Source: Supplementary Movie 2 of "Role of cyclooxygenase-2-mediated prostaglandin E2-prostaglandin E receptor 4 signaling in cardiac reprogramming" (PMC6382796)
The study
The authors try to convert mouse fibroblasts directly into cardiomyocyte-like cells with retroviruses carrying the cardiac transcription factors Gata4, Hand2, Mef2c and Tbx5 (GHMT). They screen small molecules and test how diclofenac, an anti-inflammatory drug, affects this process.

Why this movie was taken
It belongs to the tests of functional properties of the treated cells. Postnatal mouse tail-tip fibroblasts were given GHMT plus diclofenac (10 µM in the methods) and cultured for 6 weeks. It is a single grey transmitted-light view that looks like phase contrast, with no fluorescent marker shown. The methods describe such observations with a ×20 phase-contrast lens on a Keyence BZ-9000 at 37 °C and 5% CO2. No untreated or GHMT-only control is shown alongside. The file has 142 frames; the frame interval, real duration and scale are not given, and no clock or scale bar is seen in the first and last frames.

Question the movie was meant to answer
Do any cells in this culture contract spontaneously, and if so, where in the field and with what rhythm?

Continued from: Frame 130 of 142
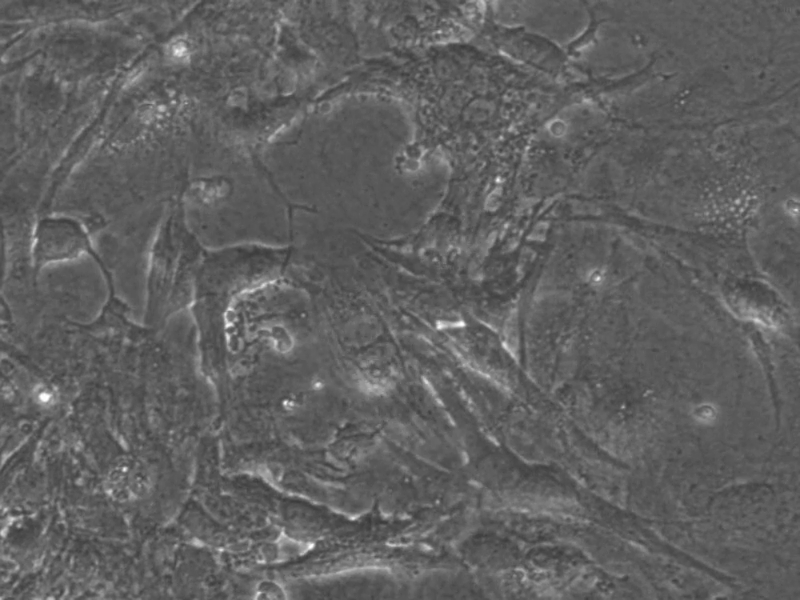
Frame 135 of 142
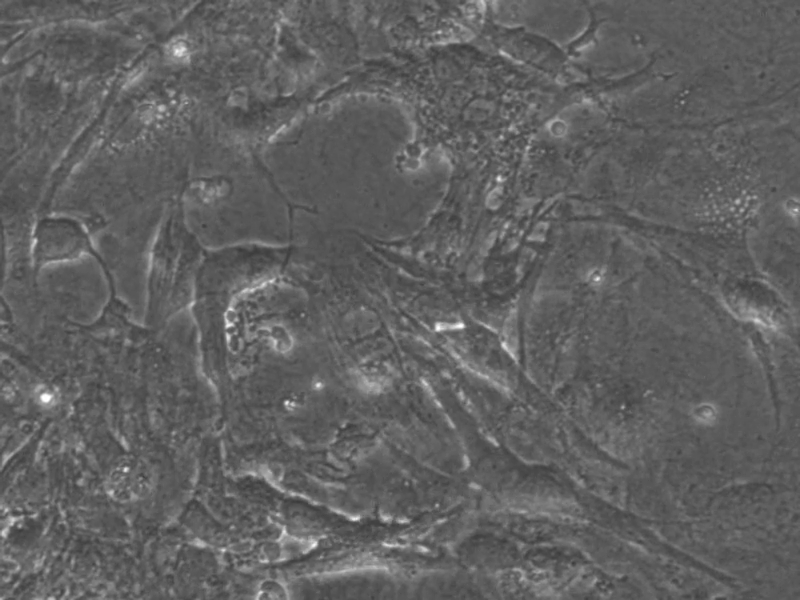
Two cells beat in turn: the granular cell, then the strip beneath the sheet's edge. The granular cell shortens from about frame 131 and peaks at 132 to 133, with its oval outline clear and its bright zone, the bundle and the sheet's folds drawn toward it. This again follows the lined patch, which peaked near frame 129, by three to four frames.

From frame 134 the strip contracts, reaching over 5% in area at frame 135. The notch becomes shallower and tissue slides in from both sides. The strip last peaked at frame 126, so this interval is only about nine frames, and a strong beat can come soon after another.

The streaked cell at the bundle's upper end releases from its beat near frame 130, letting the refractile bar slide back toward the lower tip, and the far-edge cell peaks near 131. The lined patch is relaxed by about 132, so it does not join the strip this time.

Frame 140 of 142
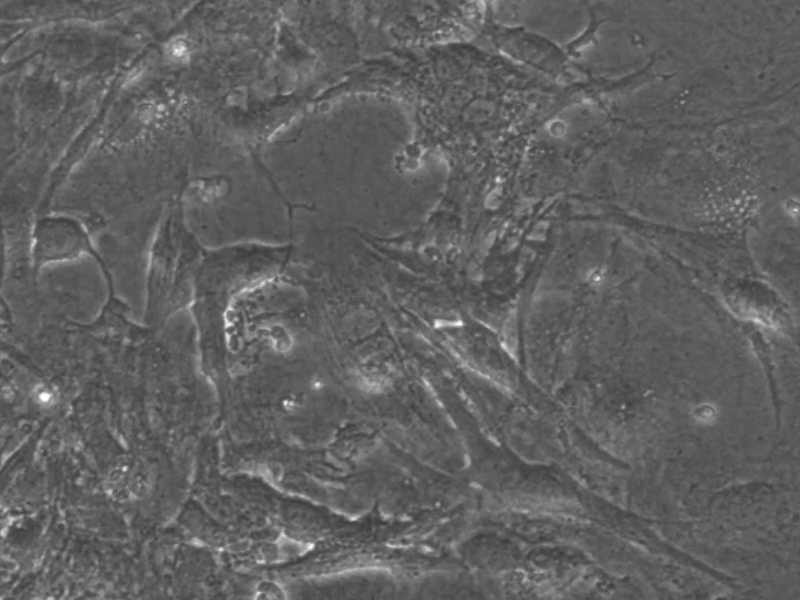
The strip beneath the sheet's edge relaxes, completing another full beat. It is still contracted at frame 136, mostly released at 137 and at rest by 138, when the notch is pointed again and the tissue on both sides has slid back. Myosin letting go as calcium is cleared, with stretched adhesions recoiling, would explain the return to the same shape. The granular cell has also let go after its beat at frame 132 and stays relaxed, so the two small bright bodies scarcely move.

The streaked cell at the bundle's upper end then contracts at frames 139 to 140, by nearly 4% in area, and draws the refractile bar toward it. The bar's movement after the sheet's recoil is therefore probably this cell's beat and need not mean that the bundle relaxes slowly. Its previous beat was near frame 130, in keeping with its faster pace of about one beat every eight frames.

The strip's last beats are far from evenly spaced, so its rhythm is spontaneous and irregular. Cardiac identity is not shown by movement alone.

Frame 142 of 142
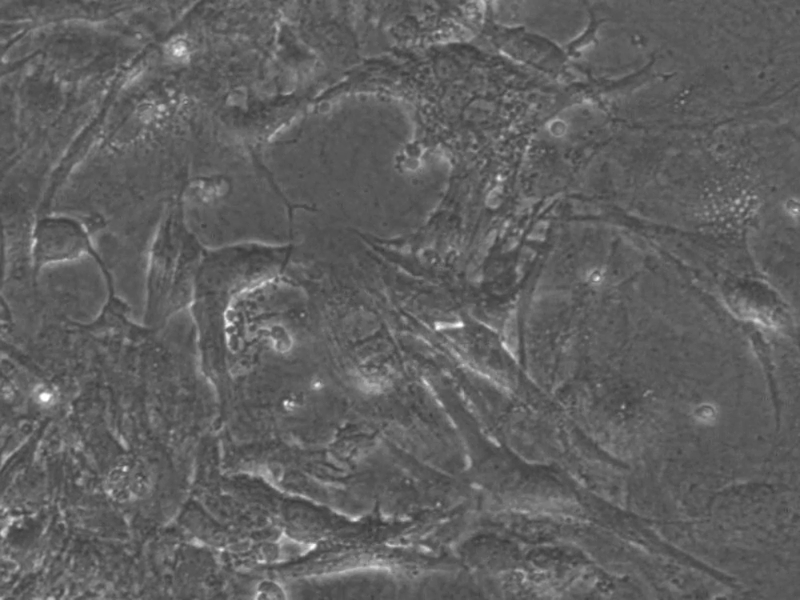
The streaked cell at the bundle's upper end relaxes as the movie ends, and the refractile bar slides back toward the lower tip from frame 140 to 142. By frame 142 the strip beneath the sheet's edge has begun to shorten slightly, and so has the far-edge cell. Both look like the start of another beat, but their peaks and recoil are not recorded. The granular cell and the lined sheet patch are relaxed, and the notch is still pointed.

Overall, the movie shows spontaneous, repeated contraction in at least four places: the strip, the granular cell, the streaked cell and the small far-edge cell, with the lined patch either a fifth or part of the granular cell. The streaked cell beats about every 8 frames and the others about every 12 to 14, with no shared beat. Many cells between them are dragged without shortening. A rate in real time, calcium, cardiac identity and the part played by diclofenac remain untested, since there is no clock, marker or control.

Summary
GHMT can switch on contractile and calcium-handling genes in fibroblasts, and after some weeks a fraction of converted mouse cells beat spontaneously (PMC8247073). In beating cells, calcium transients drive myosin to pull on actin, and adhesions pass the force to neighbours. Here several cells contract and recoil throughout the movie, each by about 3 to 7% in area and each on its own schedule. The strip beneath the thin sheet's edge peaks near frames 12, 27, 41, 49, 65, 81, 93, 102, 126 and 135. The granular cell peaks near 9, 21, 40, 52, 68, 79, 92, 106, 117 and 132, and its oval nucleus looks clearest while it contracts. The finely lined part of the sheet next to it, a streaked cell at the bundle's upper end and a small cell at the far edge of the field also beat.

The sheet lies between two pulls: the granular cell draws its folds up, and the strip draws its edge down and flattens the notch. Tissue on both sides of the strip and beyond the large gap is dragged without shortening itself. The broad cells on the other side of the bundle hardly move. Repeated return to the same shape excludes crawling. Calcium's role is inferred; the companion movie of similarly treated cells shows repeated calcium transients, but not in this field.

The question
Yes, cells contract spontaneously. The sources are the strip, the granular cell, the streaked cell bordering the gap and the far-edge cell; the lined sheet patch is either a fifth or one end of the granular cell.

Each recurs through the whole movie. The streaked cell is fastest, about one beat every 8 frames (17 beats). The far-edge cell is the steadiest, every 12 to 13 frames (11 beats). The granular cell and the lined patch beat about every 13 to 14 frames (10 each). The strip usually waits 8 to 16 frames, with one pause of about 24 broken only by a faint twitch near frame 112. There is no shared beat. The frame interval is unknown, so no rate per minute can be given. Sarcomeres, cardiac identity and diclofenac's contribution remain untested; a published review reports about four times more beating cells with diclofenac added to GHMT (PMC8247073).

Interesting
1. Neighbouring cells beat out of step. The granular cell leads the strip by 3 to 6 frames at first, coincides with it near 40, 79 and 92, and follows it by 3 to 4 near 52, 68 and 106. Force passes between them, but the trigger apparently does not, perhaps because gap junctions are few. I am confident of the asynchrony, less of its cause. Calcium imaging of several cells with connexin 43 staining, and a gap-junction blocker, would test it.

2. The lined patch shortens 3 to 4 frames before the granular cell in six of their last seven shared beats. This may be a contraction wave along one cell or coupling between two; rebound of the stretched granular cell could add to it. My confidence is moderate for the order and low for the cause. A membrane label with fast calcium imaging would decide.

3. The strip almost misses a beat near frame 112 and then makes its strongest contraction at 126. Refilling of calcium stores during the pause could explain this, as in heart muscle. In the companion calcium movie a cell also shows a few small transients among full-sized ones. My confidence is low, with one example. Pacing with set pauses, and depleting stores with ryanodine or thapsigargin, would test it.

